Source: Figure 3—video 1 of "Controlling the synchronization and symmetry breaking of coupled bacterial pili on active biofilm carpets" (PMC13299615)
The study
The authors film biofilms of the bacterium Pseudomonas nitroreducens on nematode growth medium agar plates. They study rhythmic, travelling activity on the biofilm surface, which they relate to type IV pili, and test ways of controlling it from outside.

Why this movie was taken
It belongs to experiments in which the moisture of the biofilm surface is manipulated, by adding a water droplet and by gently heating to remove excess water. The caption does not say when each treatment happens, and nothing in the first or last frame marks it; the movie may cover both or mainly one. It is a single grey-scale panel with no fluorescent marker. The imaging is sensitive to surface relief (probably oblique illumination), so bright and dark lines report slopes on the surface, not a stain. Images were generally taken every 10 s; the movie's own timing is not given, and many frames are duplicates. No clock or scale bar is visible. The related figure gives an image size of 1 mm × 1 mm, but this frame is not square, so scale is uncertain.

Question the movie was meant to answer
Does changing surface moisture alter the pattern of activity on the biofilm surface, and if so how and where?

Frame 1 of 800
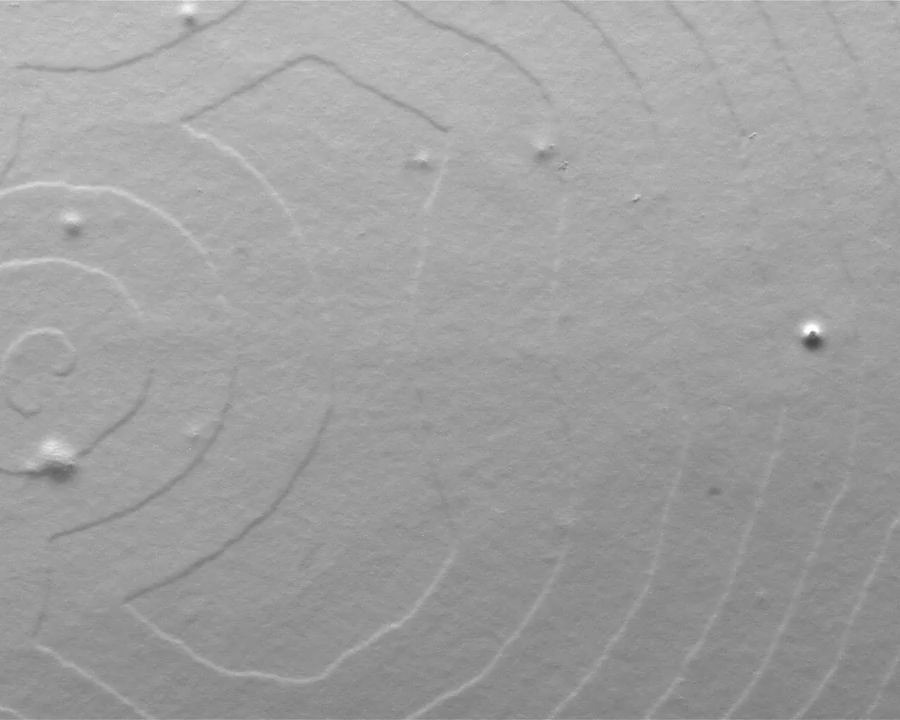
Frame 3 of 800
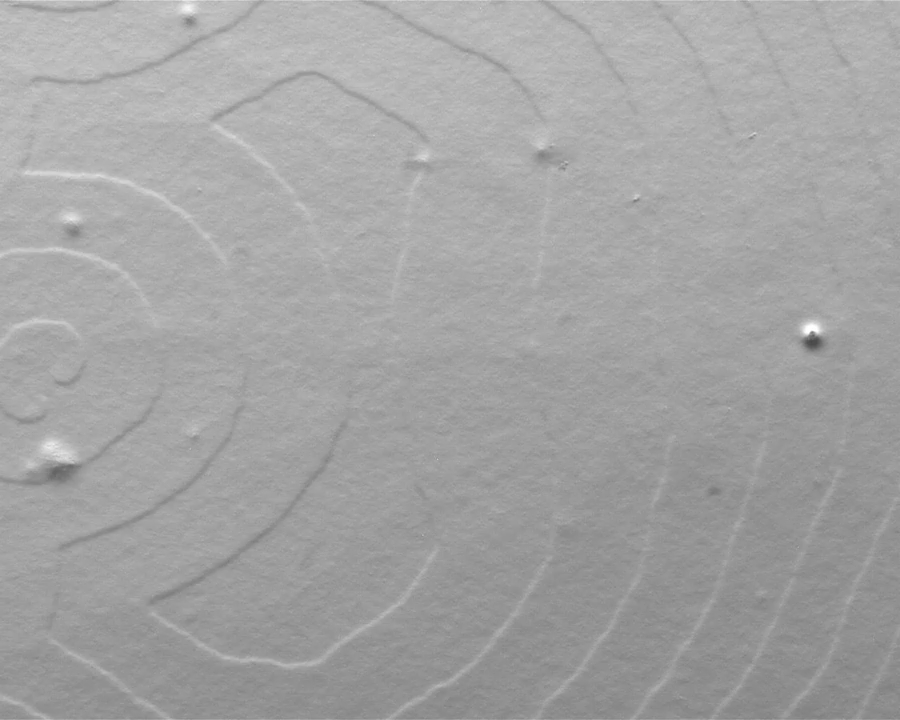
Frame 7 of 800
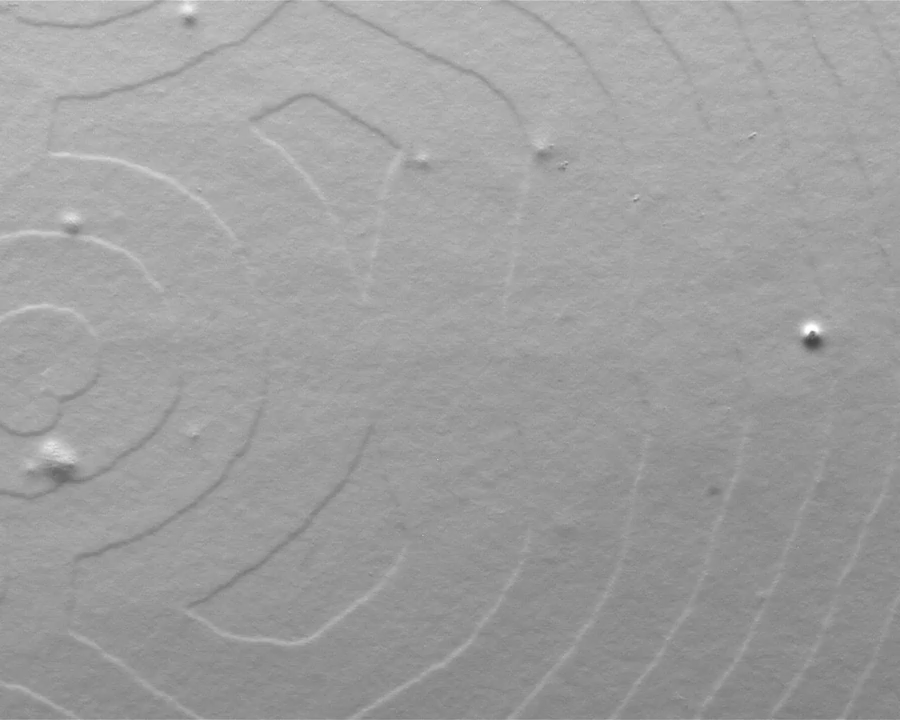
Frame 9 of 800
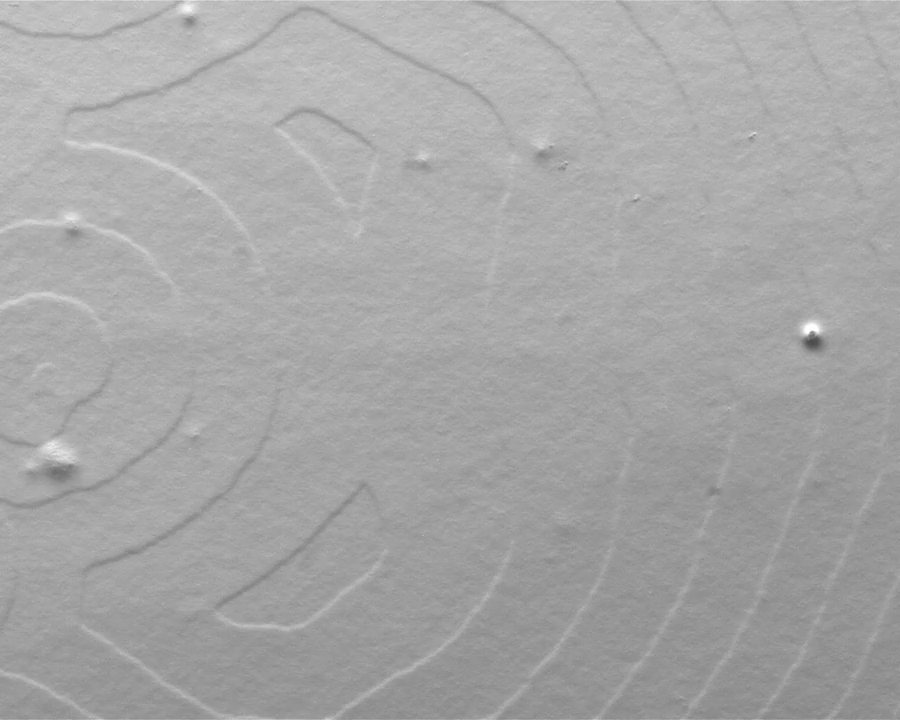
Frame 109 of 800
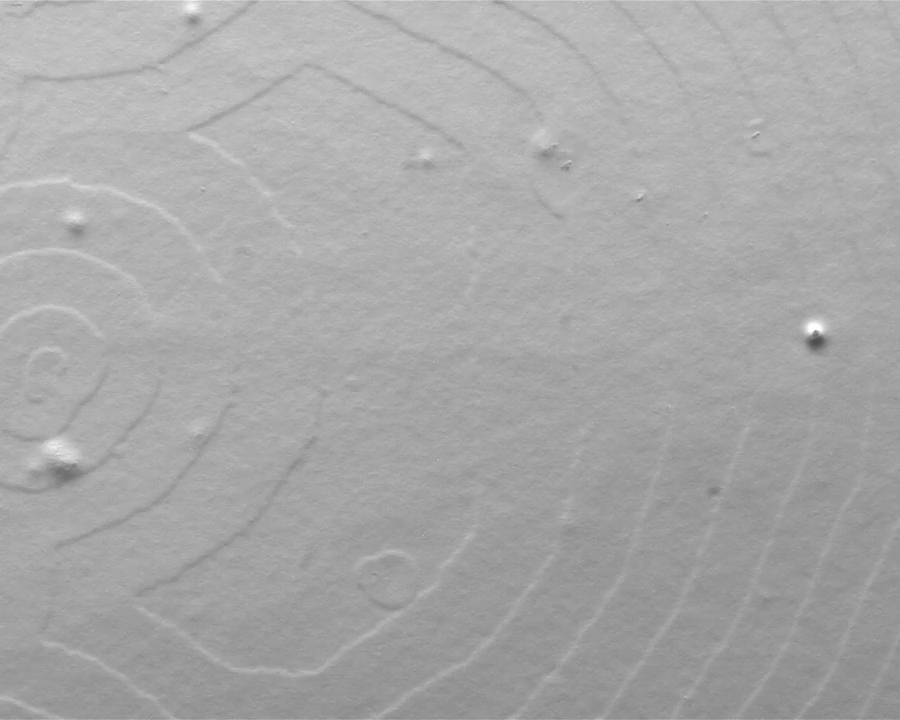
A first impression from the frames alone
New ring centres seem to arise where the biofilm used to fire last. Seen: in frame 9 the last two islands not yet swept lie in the collision zone. The first new centre (frames 73-115) sits close to the sharp outer corner of the lower island. Many later rings (frames 115-229) appear in the former upper collision zone and the middle band. The zone just around the original pacemaker and the straight incoming fronts at lower right stay nearly free of rings at first. Inference: while every cell's cycle shortens, waves reaching the most distant cells were launched at an older, slower tempo. Those late-firing cells may finish recovering and fire on their own before the wave arrives. New pacemakers would then be placed by wave geometry and by the speeding-up itself, with no need for damage or a special cell type. This is more specific than 'wave break or spontaneous firing' in the notes. Counter-examples are the centres at the upper mounds and upper right, which are not clearly on a collision line.

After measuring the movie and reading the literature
New wave centres do not follow late firing
When this bacterial biofilm speeds up, new ring-shaped wave centres do not appear preferentially where the old waves arrived last; they are found more often than chance at small fixed irregularities of the surface, as the authors already propose, although the cause is not proved.

The main result is negative. The film fires last along a line where waves from a spiral pair at left meet a train from off-screen. The first reader proposed that, as the film speeds up, new pacemakers arise there because waves reach those cells too late. Only 5 of 19 new centres lie in the latest-firing quarter, as chance predicts (mean delay percentile 0.52, p=0.75). Automatic site lists of 9, 12 and 15 agree.

The local description is right. Two last-swept islands recur on the line, and the first clear ring, closed by frame 73, grows at the end of the lower one. But four of the five earliest centres lie 201-503 px away, inside the incoming train. The nine later centres lean weakly towards the line (uncorrected p=0.04 for distance, 0.22 for delay).

The proposed mechanism has a small true core. Island lag behind the pacemaker grew from 3.04 to 3.27 cycles while the period fell 28%. Constant wave speed would give about 4.2, so waves quickened nearly in step, leaving a mismatch of only about 4-6%.

What does mark the sites is fixed relief present before any ring: 12 of 19 in the top quarter using frames 1-39, 15 of 19 using frames 21-59; automatic lists 6 of 9, 8 of 12, 11 of 15; 7 of 11 without visible specks. This is a correlation. Seven of 11 specks made no centre, and the first ring sits on ordinary-looking surface.

One prediction of that explanation failed. If the sites were already fast, they should fire ahead of their surroundings before their rings appear. Sixteen measurable sites did not (frames 1-61). The first centre alone rose clearly, to 0.16 cycle ahead, as it formed. Contrast is poor at many of the others, so heterogeneity may switch on only with heating, or the measurement may miss it; noise-driven firing remains open.

The source paper already attributes new centres in this movie to inhomogeneities, in the Figure 3 legend, the text and an author-response image. The nearest outside case opened, mitotic waves starting at nuclei in frog-egg extract, measured a faster local period; that was not achieved here.

Limits: one movie, partly hand-read sites and onsets, no temperature record, and none of five other movies offers a matching speed-up. A small bias from wave timing is not excluded, but it is not needed.

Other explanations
1) Late arrival or tempo lag (first reader), 0.07 as main cause. For: the first ring is on the late edge; island lag behind the pacemaker grows 3.04 to 3.27 cycles as the period falls from 15.6 to 11.2 frames; five cycles took 66.0 frames at the lower island against 63.3 near the pacemaker. Against: 5 of 19 in the latest quarter; 4 of 5 earliest centres far from the line; constant wave speed predicts about 4.2 cycles, so waves quicken too and the mismatch is only about 4-6% (inference).
2) Uneven heating, 0.12. For: four of five earliest sites are at right; the lower right gains 0.28 cycle on the pacemaker. Against: lower right has 1 of 19 centres, the latest. No temperature record.
3) A shallow horizontal streak near y=360 (a form of heterogeneity). For: 7 of 19 in y=335-435, p=0.012, chosen after seeing the data. Against: centres lie mostly beside it.
4) Random (noise) firing in a more excitable film, 0.12. For: authors write "randomly"; no phase advance before birth. Against: relief enrichment and repeated firing at fixed places.
5) Front breaks, 0.08. For: fronts are ragged from about frame 113. Against: the first centre starts ahead of an intact front; breaks were not tested for the other centres.
6) Artefact: drift of about 6 px in x, corrected; sideways fronts are faint. Low probability for the rings themselves.

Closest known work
Nearest: PMC13299615 (source, opened): same movie; attributes centres to nonuniformities. What I add is the count against relief and delay, the null for the collision-zone idea, and the failed fast-spot test. PMC7314552 (opened passages): Xenopus-extract mitotic waves start at nuclei that oscillate faster than surroundings; there the faster period is measured, here it is not. PMC6408547 (opened passages): Dictyostelium model, centres in denser areas; modelling only. PMC4855178 (opened passages): heterogeneity generates waves in one-dimensional oscillatory media. My searches (open titles and abstracts only) found no paper on pacemakers preferring last-activated zones during speed-up.

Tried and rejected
Low-threshold detector hits: sign-flipped null as frequent. Single-site firing lists: beats missed in the faint band and after about frame 120. Phase-oscillator simulation: under one wave in transit, and its specks were sources before any speed-up, so not used. Relief growing just before birth: no consistent rise at eight sites. Phase advance before birth: absent in 16 sites, seen only at the first centre as it formed; I withdraw the statement that all sites behave as locally fast spots.

